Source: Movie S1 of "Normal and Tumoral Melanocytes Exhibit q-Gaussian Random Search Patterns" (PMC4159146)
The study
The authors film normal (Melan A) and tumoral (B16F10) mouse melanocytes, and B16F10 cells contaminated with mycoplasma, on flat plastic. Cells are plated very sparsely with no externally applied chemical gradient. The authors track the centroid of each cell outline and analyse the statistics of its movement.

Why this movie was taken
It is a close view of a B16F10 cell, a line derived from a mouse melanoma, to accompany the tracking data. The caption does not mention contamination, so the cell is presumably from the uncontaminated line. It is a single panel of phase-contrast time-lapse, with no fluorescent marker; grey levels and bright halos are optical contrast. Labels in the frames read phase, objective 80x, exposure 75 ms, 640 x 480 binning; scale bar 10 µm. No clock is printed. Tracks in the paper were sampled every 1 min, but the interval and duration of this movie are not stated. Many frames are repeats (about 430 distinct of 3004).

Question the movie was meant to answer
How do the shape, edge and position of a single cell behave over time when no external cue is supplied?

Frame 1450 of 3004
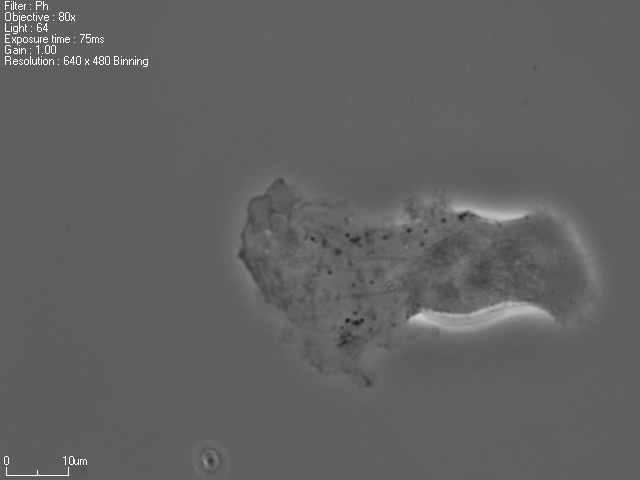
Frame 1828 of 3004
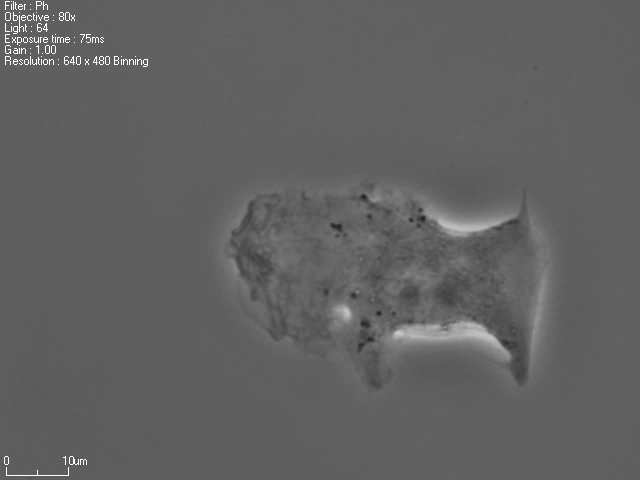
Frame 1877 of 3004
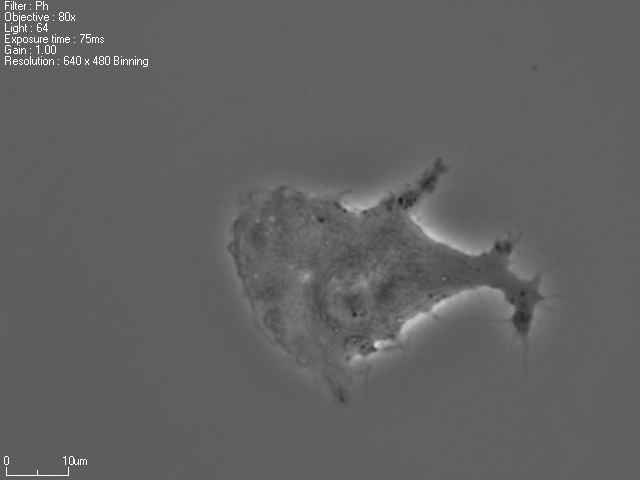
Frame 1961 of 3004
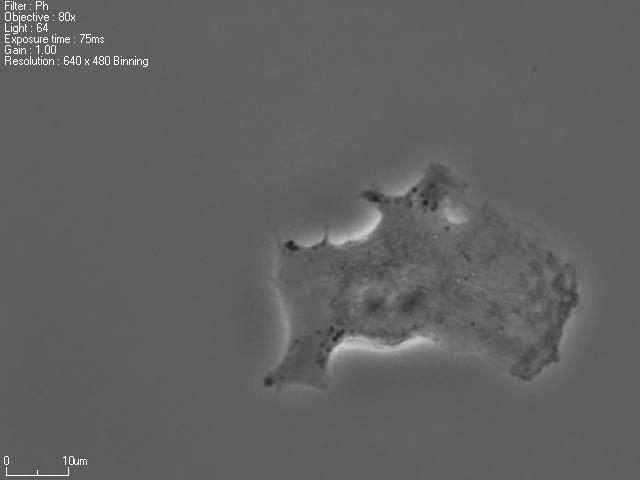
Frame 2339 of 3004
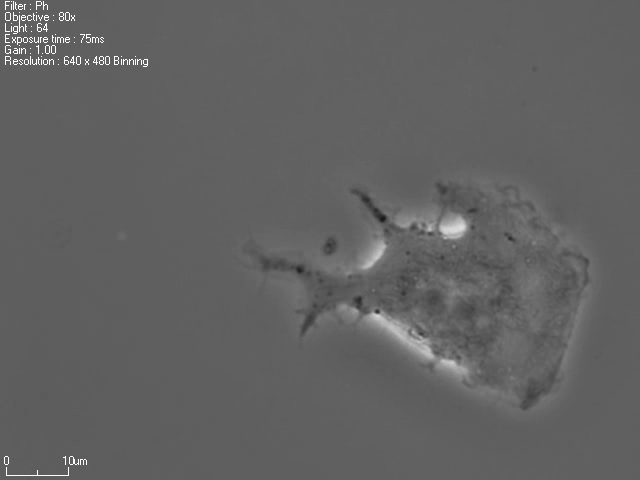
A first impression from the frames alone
The nucleus shuttles like a fairly regular oscillator, with turning points that hardly drift. Seen: in the sampled frames the nucleus is near one extreme at about 1631, 1877, 2231, 2514 and 2832-2892, and near the other at about 1450, 1802, 2060, 2339-2403 and 2660. A full swing therefore takes roughly 250-350 movie frames. After about 1800, each sampled extreme recurs within about 2-3 µm along the axis. Known: opposed lamellipodia can oscillate out of phase in other melanoma lines, modelled as Rac-Rho competition with matrix feedback (PMC5436877). Inference: after the early excursion this cell behaves as a relaxation oscillator between two fixed sites rather than as a random walker. Centroid statistics would then contain a periodic component that a persistent-random-walk fit would miss. About 430 distinct images fill 3004 frames, so the real period is unknown.

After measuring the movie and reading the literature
Unconfined melanoma cell swings back and forth rhythmically
In the one cell filmed, a mouse melanoma cell on plain plastic slid its nucleus and body back and forth along one line about five times at a fairly steady rhythm in the later half of the movie, turning at nearly the same place on one side and less exactly on the other.

What counts against the claim comes first. It rests on one cell, one movie and about five cycles. The regular window was chosen by eye and not corrected for. Over the whole movie the periodicity test fails (p about 0.3), because the first 1300 frames hold larger, irregular excursions.

Within the later half, the first reader's observation is real. One end of this B16F10 melanoma cell spreads a broad lamellipodium while the other thins to a tail and retracts; then the ends swap. I followed the main nucleolus as a marker of the nucleus and, separately, the centroid of the outline. The nucleus swings about 17 µm along a nearly horizontal line with a cycle of 311 ± 36 movie frames; the centroid cycle is 332 ± 38. Five of five left turns fall within 1.5 µm. The five right turns spread over 6.5 µm and tend inward, so 'hardly drift' is true at one end only.

The body leads: the nucleus trails the centroid by about a ninth of a cycle, and footprint area rises and falls twice per cycle. That alternate spreading and retraction carries the nucleus is an inference; no force or signal was measured.

A confined persistent walk rarely matches the late window (p = 0.0003-0.007), yet half-swings vary almost twofold and fitted phase memory lasts about one cycle. 'Noisy quasi-periodic shuttle' is supported for this cell. 'Relaxation oscillator between two fixed sites' was not tested. Frame repetition is unlikely to create the rhythm: step sizes fit about 721 evenly spaced images. A competing fit scored higher and was rejected because all ten displayed pairs move. The cycle would be 75-80 min only at an assumed 1-min interval.

The source paper partly shows the behaviour. It describes elongations forward and backward and constrained migration, citing this movie. Fig 1B tracks retrace bands. In Fig 3B one of eight B16F10 curves dips twice, four dip once or flatten and three keep rising. Fig 4B shows no clear negative lobe, which argues against generalising. The text I read names no period or nuclear shuttling. Fig 2 and the supplements were not seen.

Out-of-phase lamellipodia in melanoma lines on fibronectin-coated posts (PMC5436877) and quasi-periodic nuclear shuttling on printed lanes (PMC7153896) are known. What is left is the lack of any imposed lane. Tracking many isolated cells for ten or more cycles, at a known interval, would settle it.

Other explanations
1. Confined persistent random walk with no intrinsic rhythm, about 25%. For: few cycles, window chosen after the fact, whole-movie test not significant. Against: late-window p = 0.0003-0.007, uncorrected for the choice.
2. Fixed adhesive spots or the cell's own deposited matrix set the turning sites, and travel time sets the period, about 30%; compatible with the main explanation, so not exclusive. For: left turns within 1.5 µm. Against: nothing on the substrate is visible; right turns spread over 6.5 µm. Not tested.
3. Artefact of repeated frames or stage motion, under 5%. Against: regular repeat pattern; median background difference 0.04 grey levels against 6.1 in the cell; the opposite ends move differently.
4. Nucleolus mis-tracking, about 3%. For: automatic track jumped near frames 1650-1790, so the 1783 turn is less exact. Against: the independent centroid gives a similar cycle and montages agree.

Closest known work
Nearest: PMC5436877 (opened at key passages): human melanoma lines with two lamellipodia oscillating out of phase, modelled by Rac-Rho-matrix feedback. Same: melanoma, two alternating ends, back and forth. Differs: fibronectin-coated post arrays that align cells, other lines, no tracking of the nucleus in the passages read.
PMC7153896 (opened at key passages): MDA-MB-231 nuclei shuttle quasi-periodically on printed microlanes 120-270 µm long, period growing with lane length. Same: nuclear track and frequency spectrum. Differs: walls set the turning points, longer travel.
Left as new: a shuttle of about 17 µm on plastic with no imposed lane, in 1 B16F10 cell, with its nuclear turning points measured.
PMC12392504 (abstract only): limit-cycle hopping on two-square patterns; confined. PMC11062138 (abstract only): review of 1D migration. PMC4159146 is the source.

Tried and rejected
First texture-only segmentation broke up inside the cell; replaced by a filled outline with halo peeling, which still includes some halo. Background-noise correlation could not identify duplicates. Skipped file frames could not be viewed. Image periods of 13.6, 10.7 and 8.3 file frames rejected because they imply stationary pairs. Whole-movie periodicity test: not significant. Matching the movie to a named track in Fig 1B: suggestive only. Search for a follow-up shape study by the same group: none found. Not run: surrogate test corrected for window choice; relaxation-oscillator test.

